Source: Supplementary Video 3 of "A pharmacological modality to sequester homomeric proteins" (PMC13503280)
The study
The authors design two-headed small molecules, each made of two linked copies of a ligand, meant to bridge separate copies of a target protein that naturally forms symmetric complexes. They test what these molecules do to several targets in vitro and in cells. One target is Keap1, a dimeric protein that regulates the cell's anti-oxidative response.

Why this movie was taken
To follow one such molecule, EL256, in living cells. EL256 is a Keap1-targeting compound carrying the fluorophore BODIPY. U2OS cells were filmed by lattice light-sheet microscopy (37 °C, 5% CO2), starting right after EL256 was added (2.5 µM in the matching figure; the video caption gives no dose). Green is taken to be the EL256 signal, so it reports the compound, not Keap1 directly. Cells were also stained with LysoTracker red, used only for location and focus and not shown. Single panel, a projection of a volume. Frames 30 min apart; printed clock (h:min:s) runs from 0:00:00 to 15:29:59. Scale bar 50 µm.

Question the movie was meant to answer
Where is the compound's fluorescence over time after it is added, and does its amount or distribution change?

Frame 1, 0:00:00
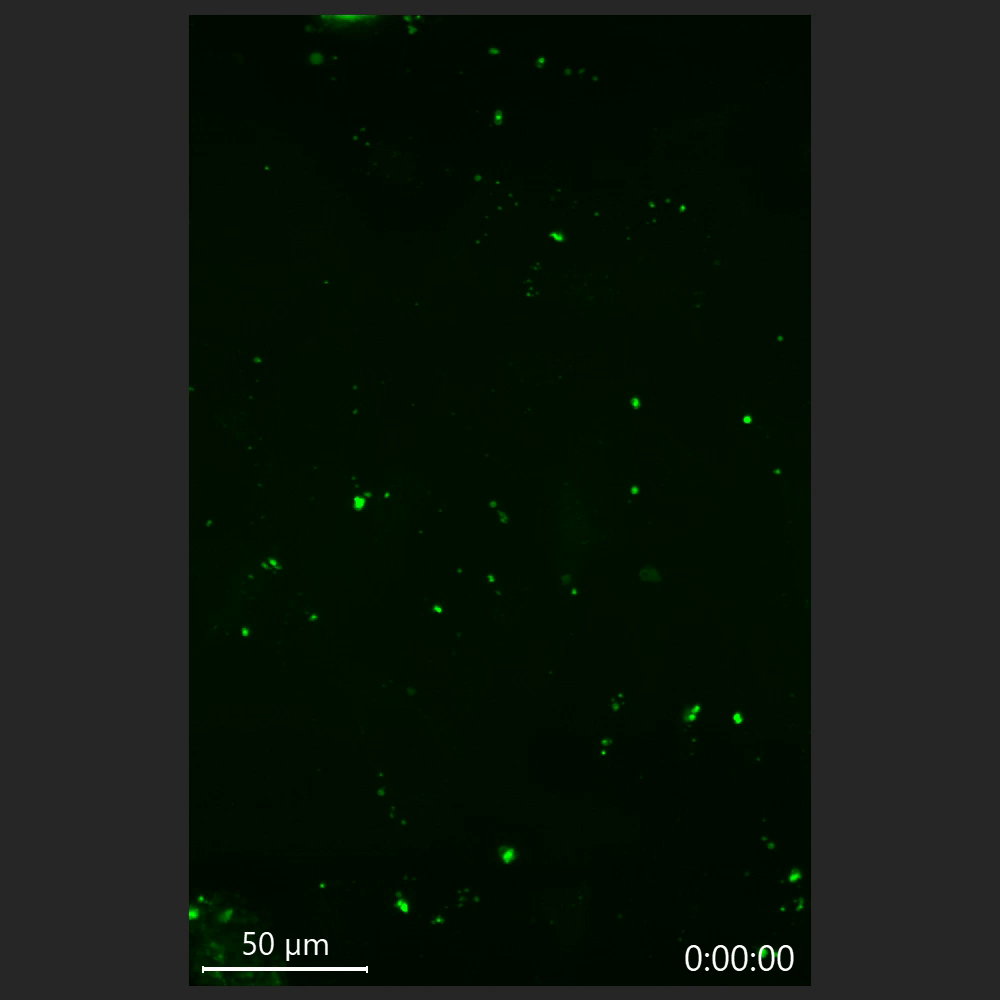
These U2OS cells, a human osteosarcoma line, carry Keap1, a mainly cytoplasmic sensor of oxidative stress. From other work, Keap1 dimerises through its BTB domains, and its two Kelch domains hold the transcription factor Nrf2 while Cul3 ubiquitinates it for degradation. Oxidants or Kelch-binding ligands weaken this control, letting Nrf2 switch on antioxidant genes. If EL256's two heads bind Kelch domains on different dimers, each dimer could join two neighbours, so linked complexes might grow into chains or clusters. The experiment asks whether the compound enters cells, accumulates and gathers in particular places. BODIPY reports EL256 itself, so a bright spot alone would not prove that Keap1 is there.

At this starting point the cells have taken up little detectable compound: their cytoplasm is almost dark, and their outlines and nuclei cannot be made out. Signal sits in scattered puncta, some in loose groups of small dots that are probably vesicles within single cells, others isolated and brighter. Because they are present at time zero, these could be autofluorescent lysosomes, rapidly internalised compound, precipitate or debris, so they are a baseline rather than evidence of Keap1 assembly. A patch of hazy signal with brighter spots at one corner may be an unhealthy, more permeable cell.

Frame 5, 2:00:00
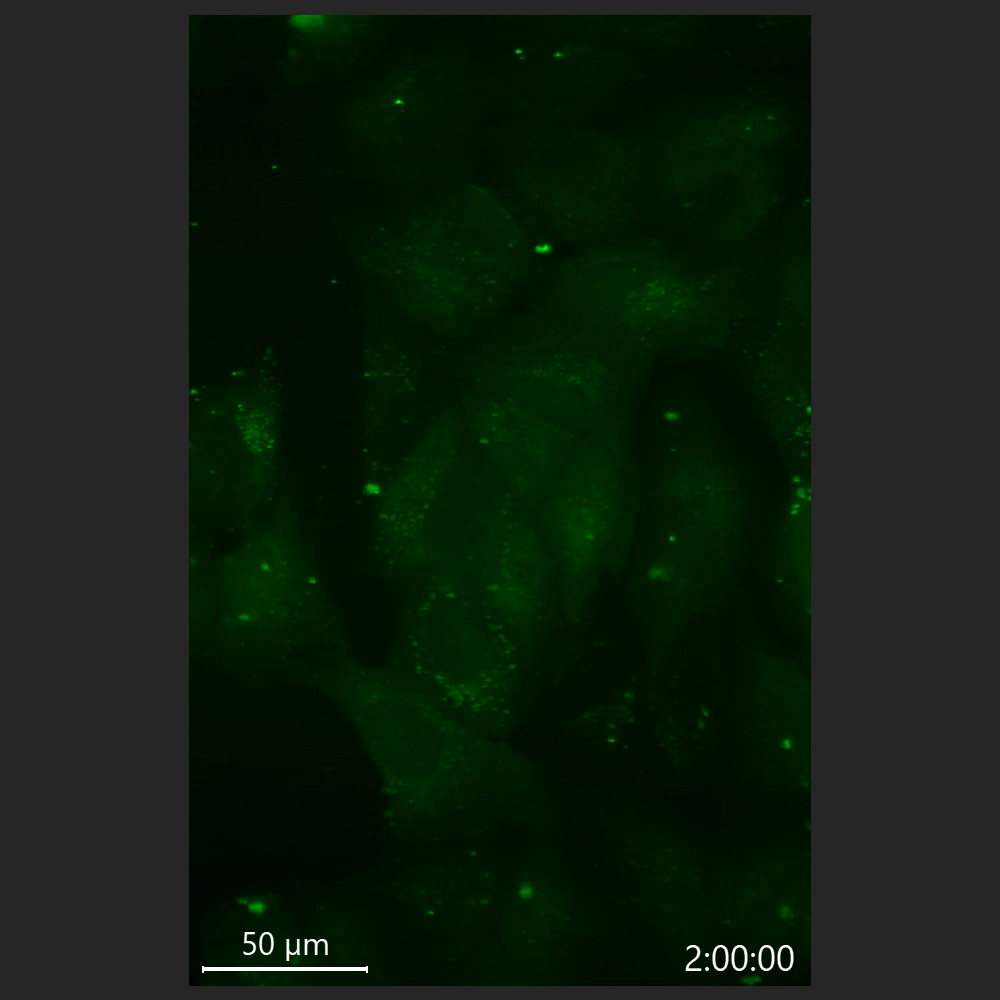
The cells are taking up EL256 and holding it. A faint haze fills their cytoplasm by 0:30 and strengthens through 2:00, so cell outlines now stand out against the dark cell-free gaps. Gradual entry across the plasma membrane, with retention by Keap1, internal membranes or both, would explain this. In one spread cell the nucleus looks slightly darker than its surroundings, which fits cytoplasmic Keap1 but also a lipophilic dye in membranes.

A second pool follows: fine puncta, barely visible at 0:30 and clear by 1:00, brighten in many cells. They cluster in patches probably beside the nucleus, and in one cell ring an apparent nucleus. That placement suggests endosomes or lysosomes, but small Keap1–EL256 assemblies remain possible without the LysoTracker signal.

Many bright time-zero spots have faded or gone, as has most of the hazy corner patch, so they were probably a separate, transient population, perhaps loose compound or debris.

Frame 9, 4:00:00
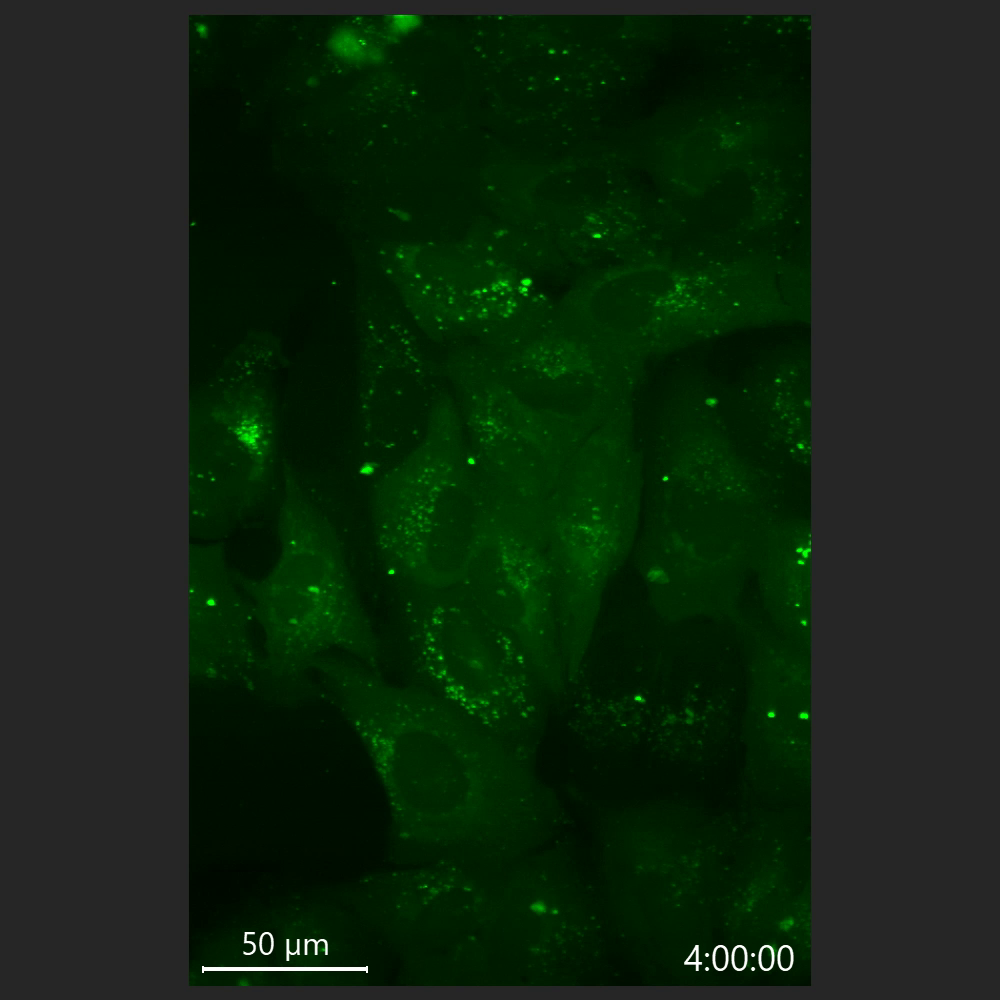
The cells keep loading EL256, and an increasing share now sits in discrete bodies. Puncta change little up to 3:00, then stand out much more brightly by 3:30 and 4:00 in most cells. In the upper central cell, fine scattered dots give way to larger, brighter ones crowded along one side. Part of this step is probably sharper focus, because cell edges and isolated bright particles sharpen in the same interval, so real loading may be more gradual than it looks. Most puncta stay beside or around nuclei, as endosomes and lysosomes often do. Progressive trapping there would explain the rise, but so would growth of Keap1–EL256 assemblies, perhaps later delivered to lysosomes.

The cytoplasmic haze also strengthens, and many nuclei now show as darker ovals. This supports the earlier hint of nuclear exclusion and fits binding to cytoplasmic Keap1 or membranes. Two adjacent cells toward the lower right have many puncta but a dim cytoplasm, so punctate loading does not simply track the diffuse pool.

Hazy, bright material near the top edge, partly in view since time zero, comes further into the field and is too large to be a single vesicle.

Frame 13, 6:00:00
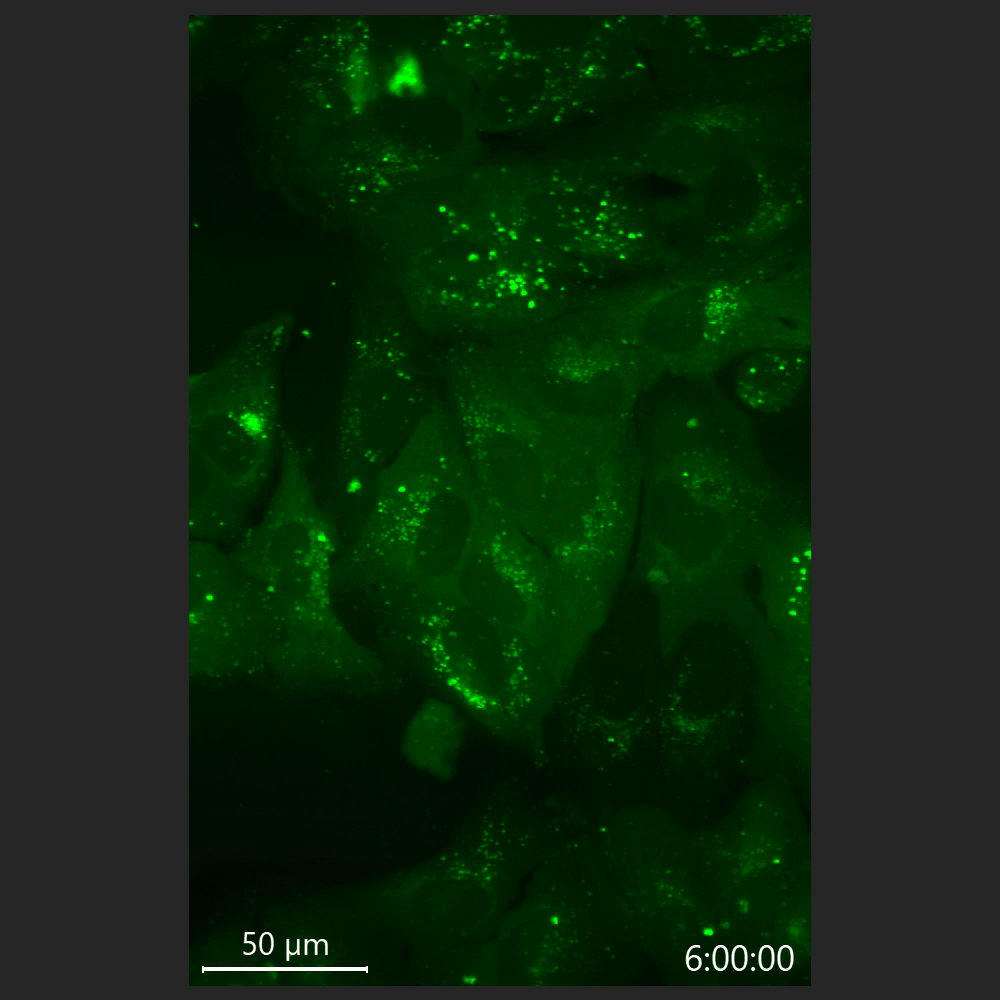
The cells continue to concentrate EL256 into bodies near their nuclei while the cytoplasmic pool rises only modestly. In the upper central cell and its neighbour, puncta become brighter and some larger. In a cell lower in the central group, a loose arc tightens into a dense crescent beside the nucleus by 6:00. Inward transport and fusion of endosomes and lysosomes could explain this, as could clustering of Keap1–EL256 assemblies. Nuclei stay darker than the cytoplasm.

The well-spread cell below that group rounds up abruptly between 4:30 and 5:00, losing its visible nuclear void and most of its distinct puncta, and is still compact at 6:00. Mitotic entry with nuclear-envelope breakdown is possible, but no division is seen, so injury or detachment remains open. A cell at the right edge rounds just as abruptly between 5:30 and 6:00 yet keeps bright puncta, so rounding does not always disperse them.

The large bright material at the top now lies as two bodies beside a cell's nucleus. At several micrometres across it is more likely precipitate or a dead-cell fragment, on or inside that cell, than a normal endosome.

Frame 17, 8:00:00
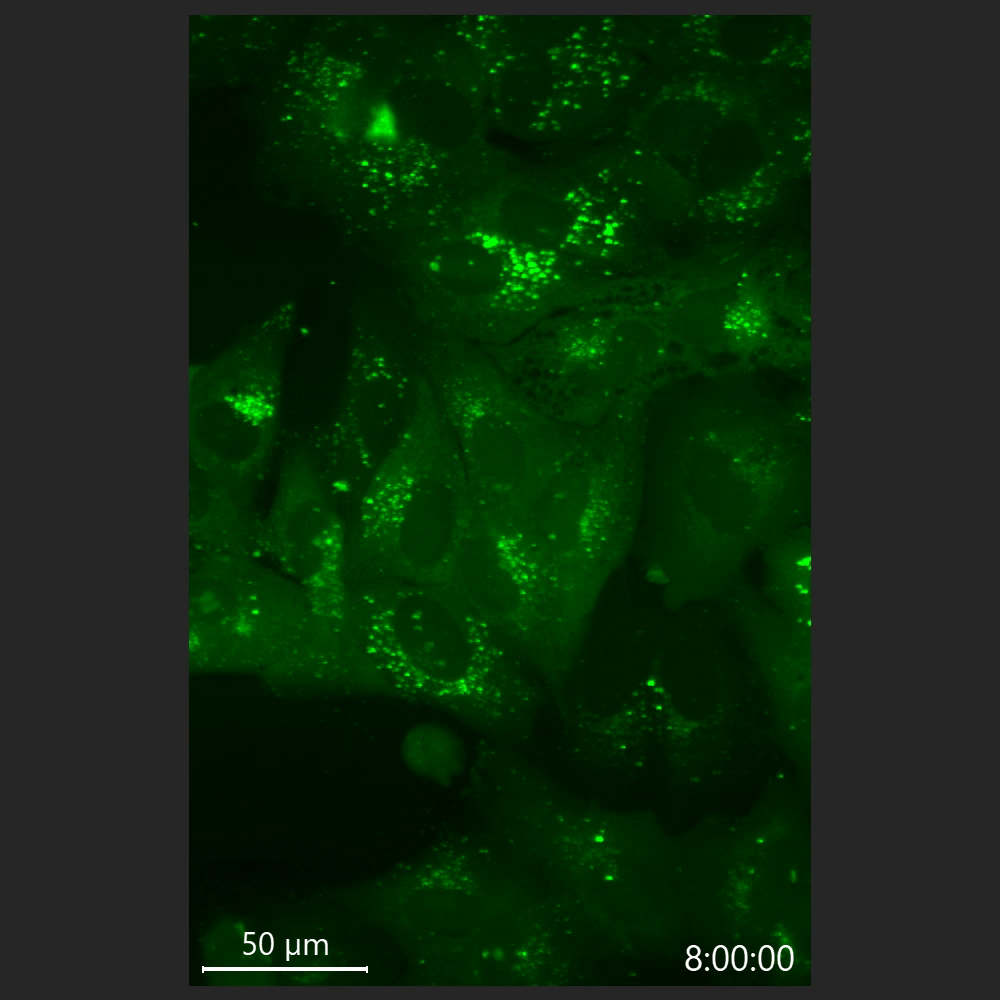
The cells keep packing EL256 into perinuclear bodies. In the upper central cell, scattered puncta gather by 7:30 into a dense, bright cluster against the nucleus, and remain distinct when crowded. The lower cell's crescent instead loosens into an arc of separate dots by 8:00, so its compaction was reversible. That mobility fits vesicles moving along microtubules better than a solid mass, though Keap1–EL256 assemblies inside or attached to vesicles remain possible.

Two neighbouring cells below the upper cluster develop small dark voids, first faint at 6:30 to 7:00 and obvious by 8:00. These are probably fluid-filled vacuoles that exclude the compound, perhaps swollen endosomes or macropinosomes; compound or imaging stress could contribute.

The rounded cell in the gap stays undivided for about three hours, making normal mitosis less likely. The one at the right edge dims and slides toward the edge of view, passing almost wholly out of it by 7:30, so its fate is not seen. The two dim lower-right cells draw puncta toward their shared border, each still around its own nucleus.

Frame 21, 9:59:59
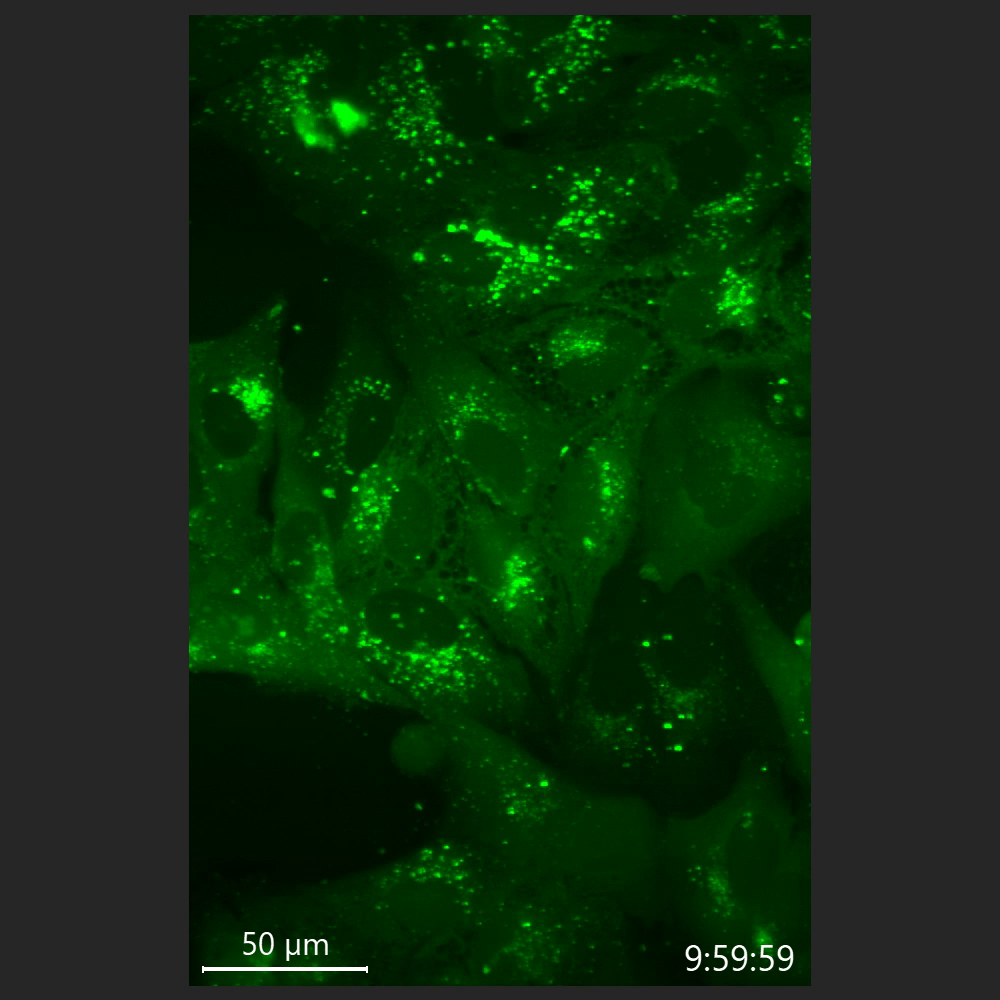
The cells keep moving EL256 into perinuclear bodies, and those bodies stay mobile. In the upper central cell, bright puncta crowd into a nearly continuous band along the nucleus, with separate dots beside it; close packing or fusion could produce this. The lower cell's arc gathers again beneath its nucleus by 9:59, while the two dim neighbours' puncta draw apart toward their own nuclei. Such rearrangement still fits trafficked endosomes or lysosomes, perhaps carrying Keap1–EL256 assemblies. Both of those cells keep a dim cytoplasm, so cells still differ in their diffuse pool.

Vacuolation is spreading. In the two cells affected first, voids pack into honeycomb patches around the nucleus by 9:30, and similar ones appear among cells of the central group. They remain dark beside bright puncta, so they are probably a separate, fluid-filled compartment; the cause is unknown without untreated cells.

Cells below the gap extend into it around the rounded cell, which fades without visibly dividing, possibly through leakage, lifting or flattening. At the right edge, where the other rounded cell left view, a cell with dim cytoplasm and large bright puncta comes into view by 9:59; it may be the same cell returning.

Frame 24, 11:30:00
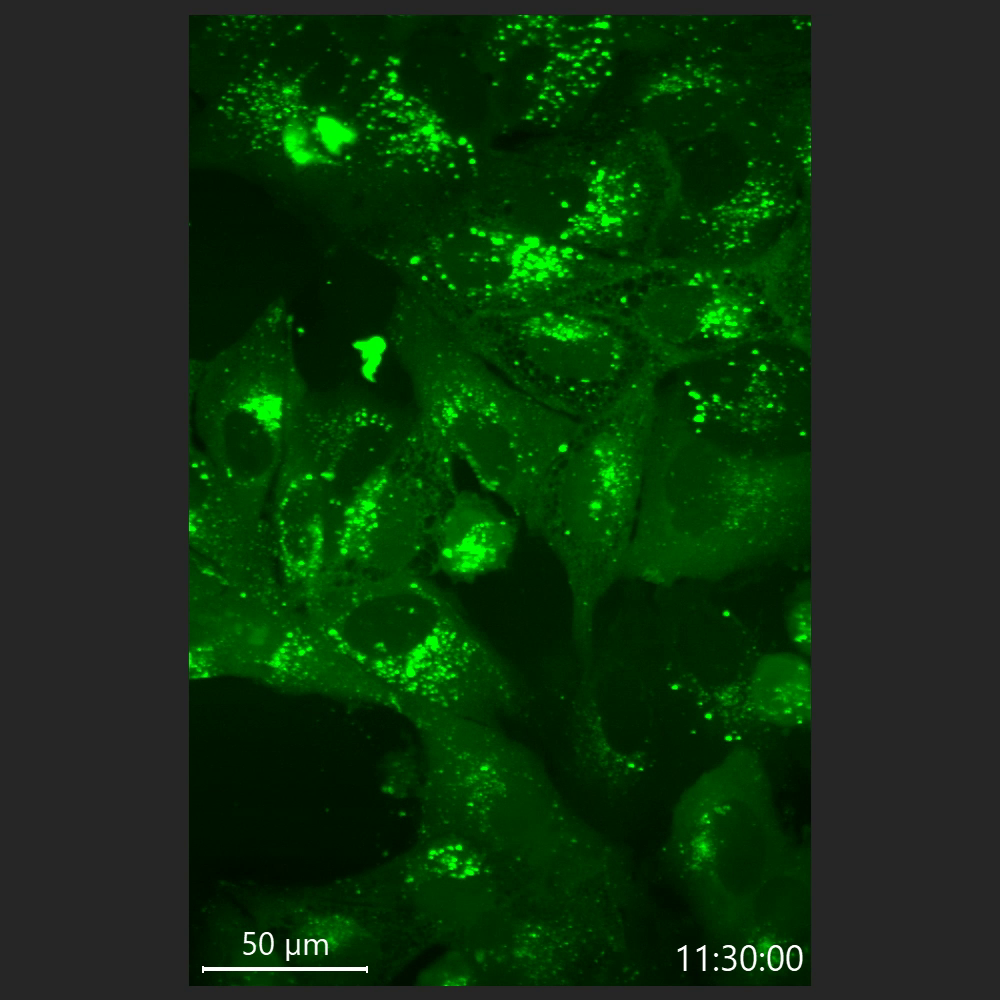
The cells still concentrate EL256 in perinuclear bodies, but some are now losing their spread shape. In the upper central cell, the band along the nucleus gathers by 11:00 into a dense cluster of large dots at one end, again suggesting transport or fusion of endosomes or lysosomes, possibly carrying Keap1–EL256 assemblies.

A vacuolated central cell that brightened through 11:00 pulls away from its neighbours and rounds up by 11:30, opening a gap. It packs its puncta together, its voids can no longer be made out, and its cytoplasm looks brighter, partly because a rounded cell is thicker. An elongated cell at the right edge probably rounds too. Mitosis or stress-driven retraction could explain either; no division is seen.

The cell that came into view at the right edge instead spreads between 10:30 and 11:30. If it is the one that rounded there earlier, or its daughter, that rounding was not death.

The older rounded cell in the gap collapses into ragged remnants between 10:30 and 11:00, favouring death over the flattening suggested earlier. Vacuoles persist beside loaded puncta. An intense irregular body appears abruptly in a cell-poor gap at 11:30, more likely debris or precipitate than gradual intracellular assembly.

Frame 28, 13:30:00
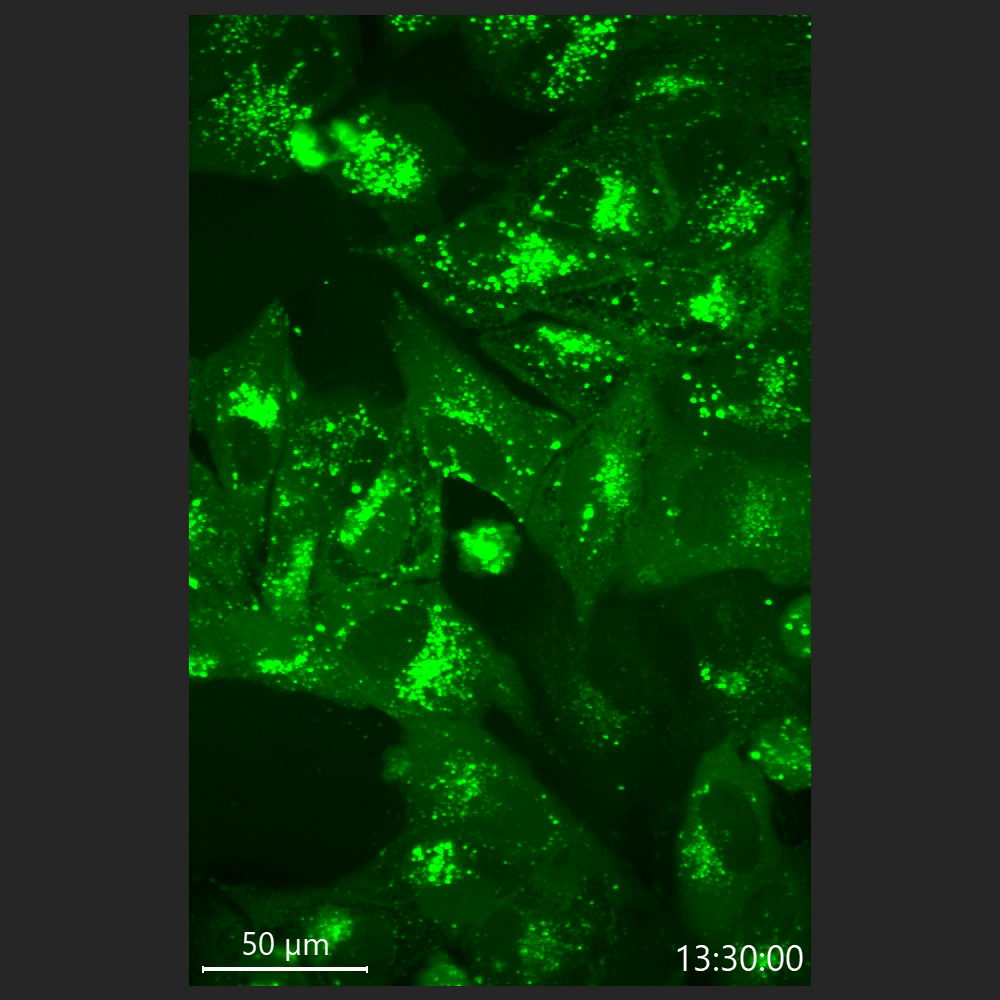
The cells keep drawing EL256-loaded bodies into tight perinuclear clusters while contacts between cells loosen. The upper central cell's neighbour condenses scattered puncta beside its nucleus, leaving a thin row of dots around the nuclear edge, and the lower cell's arc becomes a dense cluster by 13:30. Inward transport of endosomes or lysosomes probably explains this, since the puncta remain separate at cluster margins; Keap1–EL256 assemblies could be their cargo.

Near the top, a cell's loose puncta contract sharply between 13:00 and 13:30 as dark space opens around it, so retraction also crowds its bodies. A slit beside the vacuolated cell lengthens by 13:00; that cell narrows and shows fewer voids, while its neighbour keeps large ones.

The central rounded cell shrinks around its bright cluster without dividing for two hours, making stress or death likelier than normal mitosis. The irregular body in the gap vanishes by 12:00, supporting drifting debris.

